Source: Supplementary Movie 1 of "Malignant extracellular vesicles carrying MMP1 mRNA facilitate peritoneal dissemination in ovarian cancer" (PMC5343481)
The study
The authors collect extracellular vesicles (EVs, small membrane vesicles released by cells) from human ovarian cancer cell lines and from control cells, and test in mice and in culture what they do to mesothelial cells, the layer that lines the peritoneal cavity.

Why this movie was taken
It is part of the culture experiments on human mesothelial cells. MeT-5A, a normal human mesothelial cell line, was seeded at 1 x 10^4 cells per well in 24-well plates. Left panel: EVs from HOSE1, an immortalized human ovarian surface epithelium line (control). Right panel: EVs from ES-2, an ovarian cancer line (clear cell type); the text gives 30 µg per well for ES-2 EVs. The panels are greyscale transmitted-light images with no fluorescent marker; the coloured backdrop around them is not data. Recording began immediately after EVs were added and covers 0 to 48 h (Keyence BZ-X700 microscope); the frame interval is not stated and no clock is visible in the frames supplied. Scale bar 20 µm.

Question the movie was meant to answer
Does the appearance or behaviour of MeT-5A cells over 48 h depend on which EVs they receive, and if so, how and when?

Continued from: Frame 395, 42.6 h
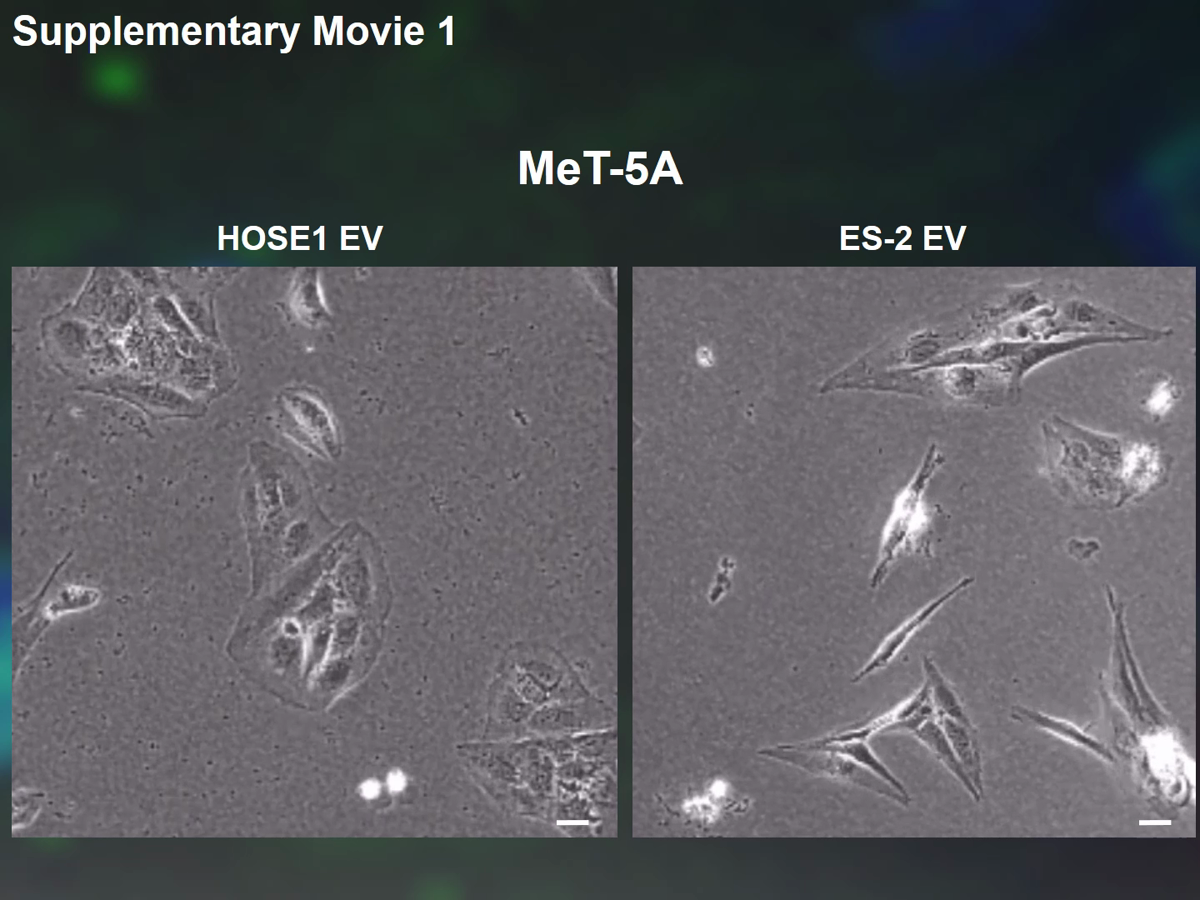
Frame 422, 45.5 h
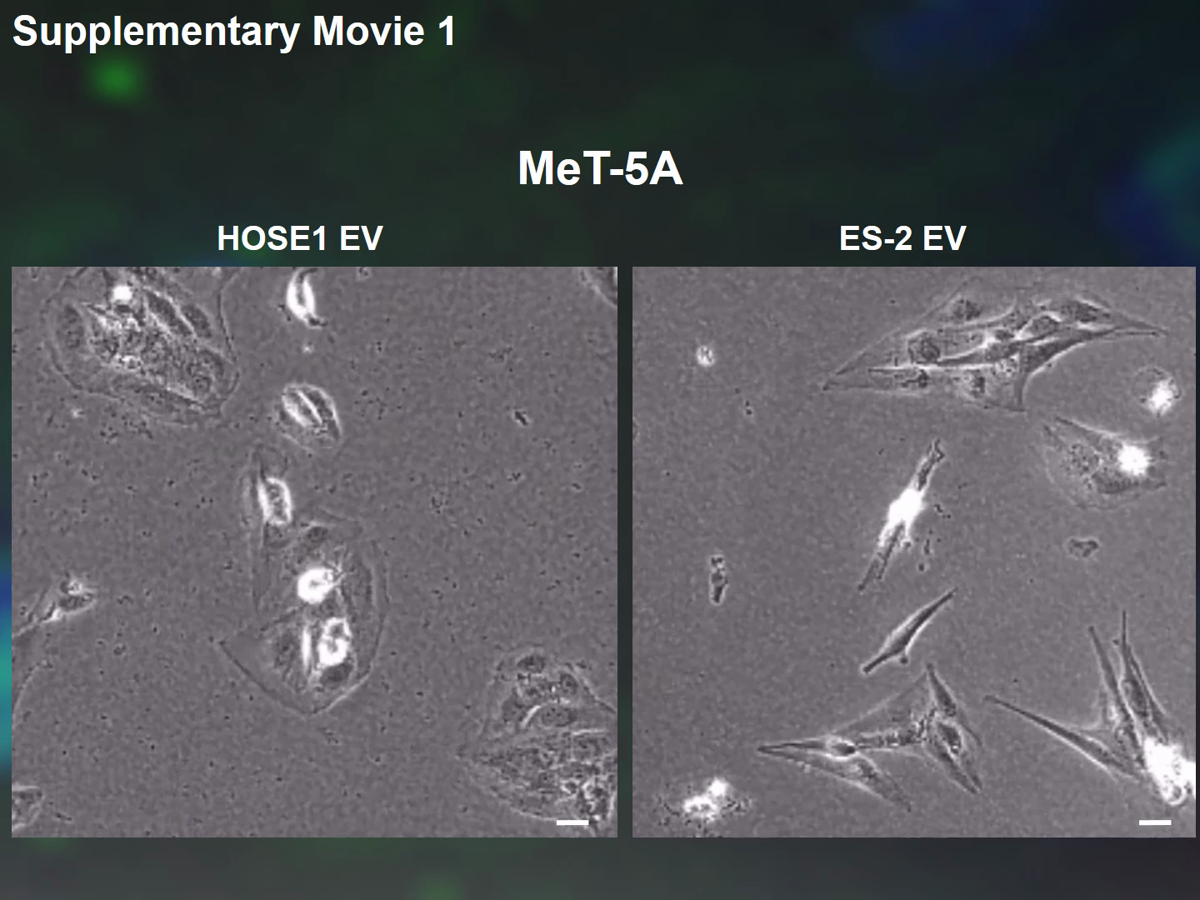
MeT-5A cells keep proliferating under both EV treatments, so the contrast lies in how daughters are arranged and in how many cells fail, rather than in whether cells divide. The isolated control cell contracts, rounds, splits and flattens as two narrow bodies within one oval outline. A cell in the lower control cluster does the same and is reabsorbed into its island. Three bright, rounded bodies then appear abruptly in the middle island and the group joined to it, the lowest already lobed. They are probably related cells entering or finishing mitosis nearly together, while the island's thin margin persists.

In the ES-2 well, one upper-group cell rounds, splits and flattens within about 2 h of culture time, and the group keeps its pointed ends. The cell I described as crawling out of the column stretches back to it, and two spindles now fan upward there, so dispersal is incomplete and reversible. The bridged group also spreads thin lamellae between its arms.

The lower right-edge cell, which had respread without dividing, contracts again into a bright ball. The central bright mass compacts beside small fragments. The lower-edge and upper right-edge bodies keep exactly the same outline, as dead remains would, although no marker tests viability.

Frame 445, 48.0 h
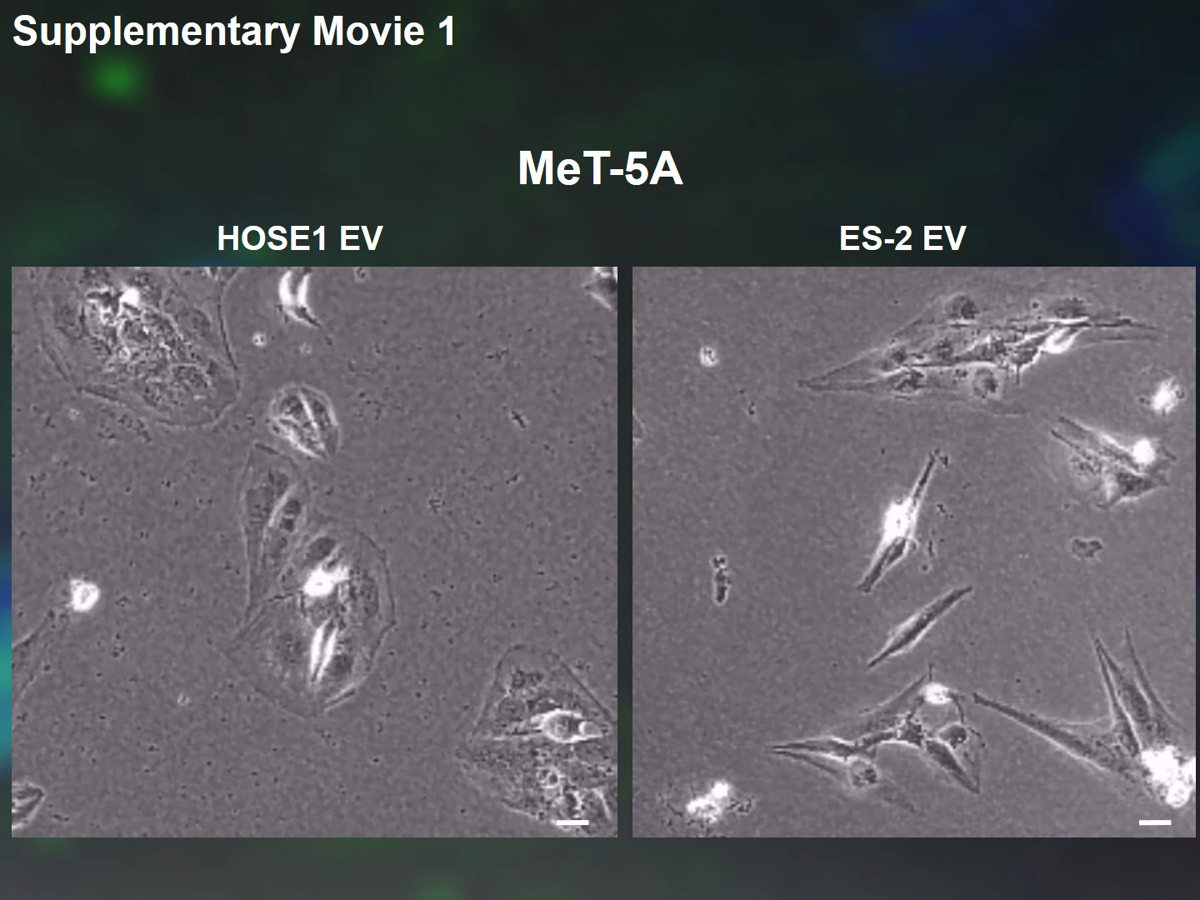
MeT-5A cells end the recording cycling under both EV treatments but organized differently: compact islands with HOSE1 EVs, slender or loosely bridged cells with ES-2 EVs. In the middle control island, the top and bottom bright cells resolve into narrow, flattened bodies beneath a persistent thin margin, supporting mitosis. The bright cell between them stays compact and irregular, so I included it too readily. One cell in the isolated control oval also rounds and resolves into narrow cells within the same outline.

In the ES-2 well, upper-group cells round in turn and each becomes two bodies within an hour, one through an hourglass shape, so these are divisions. The bridged group's apex then rounds, leaving fine strands that are probably retraction fibres, as its lamella withdraws. The free spindle stays polarized but barely travels. The central, lower-edge and right-edge bright bodies neither divide nor respread.

A clock briefly shown in the ES-2 well reads 44:40 at the 45.7 h label, which fits one image every 20 min since EV addition. The picture fits ES-2 cargo favouring a mesenchymal-like shape and weaker cohesion, with division continuing in most cells but failing in some. One field per treatment and mismatched baselines leave cause and molecular identity unproven.

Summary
Mesothelial cells normally balance cell-cell adhesion, which holds the peritoneal lining together, against actin-driven protrusion and contraction, which let single cells polarize and separate. Both cultures start as mostly isolated or small groups of cells with broad, rounded margins. The opening image is held until the 16.8 h label; after that each new image is 20 min, and a clock shown once (44:40 at the 45.7 h label) agrees. The 17.9, 20.8, 25.4, 32.0, 36.8 and 42.6 h labels are therefore about 2, 7, 14, 24, 31 and 40 h of culture. By 2–7 h, ES-2-treated MeT-5A cells have drawn out pointed ends and spindle shapes, while most HOSE1-treated cells stay broad. Cells then round, divide and respread in both wells. Control daughters mostly stay inside shared, smooth outlines and build cohesive islands. ES-2-treated cells touch, bridge and release one another through thin processes and end slender or loosely joined. Several of them round for 7–14 h without dividing, and most of these end as compact bright bodies, at least two of them motionless to the end, so death probably accompanies the remodelling.

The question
The movie answers partly. MeT-5A shape and organization differ with EV source: ES-2 EVs go with spindle-shaped, loosely connected cells, HOSE1 EVs mostly with compact islands. The difference is visible within the first 2–3 h (17.9 h label) and lasts to 48 h (29.6, 36.8 and 48.0 h labels). Most cells still divide in both wells, usually within 1–2 h of rounding, but prolonged undivided rounding is common only in the ES-2 field. In other work, ovarian cancer EVs gave MeT-5A cells a spindle shape with lower E-cadherin after 72 h [PMC7968157], and ovarian cancer EVs carrying MMP1 mRNA have been proposed to kill mesothelial cells [PMC8584135]; no marker here shows identity, uptake, mechanism or viability. The paper's second movie, of dense primary mesothelial cells, fits damage: ES-2 EVs open gaps over roughly a fifth of the field while the HOSE1 layer stays closed. One field per treatment, mismatched baselines, a control cell that was spindle-shaped from the start and later elongated control cells (27.8–36.8 h labels) limit attribution to ES-2 cargo.

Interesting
Four ES-2-treated cells rounded at about 6–11 h and stayed round for about 7–14 h. One respread without cleaving and later balled up again; the others burst into ragged, bright bodies, and two of those then kept one outline for 12–20 h. A fifth, in the central group, rounded near 24 h and followed a similar course. In drug-arrested cells, death and slippage out of mitosis are competing fates [PMC3006339], so EV cargo might stall mitosis; loss of adhesion before death is the alternative. I am confident of the long rounding and of the two motionless bodies, not of the cause. Histone and tubulin reporters with a caspase dye would separate these.

One ES-2-treated pair flattened along the pre-division axis (35.0 h label), another divided along its spindle partner (by 23.0 h), and fine strands remained beside a rounded cell at 48.0 h. Retraction fibres, which guide spindle position and keep a memory of interphase shape in other cells [PMC7614879], might carry polarity through mitosis. My confidence is low to moderate. Imaging actin and adhesions through division, with fibres cut by laser, would test it.

The free spindle stayed polarized but moved only a few micrometres in its last 8 h. Elongation may therefore be partly separable from migration, perhaps because rear release lags behind protrusion. My confidence is moderate for this cell and low in general. Tracking many cells across EV doses, with focal-adhesion turnover and traction measured, would test it.

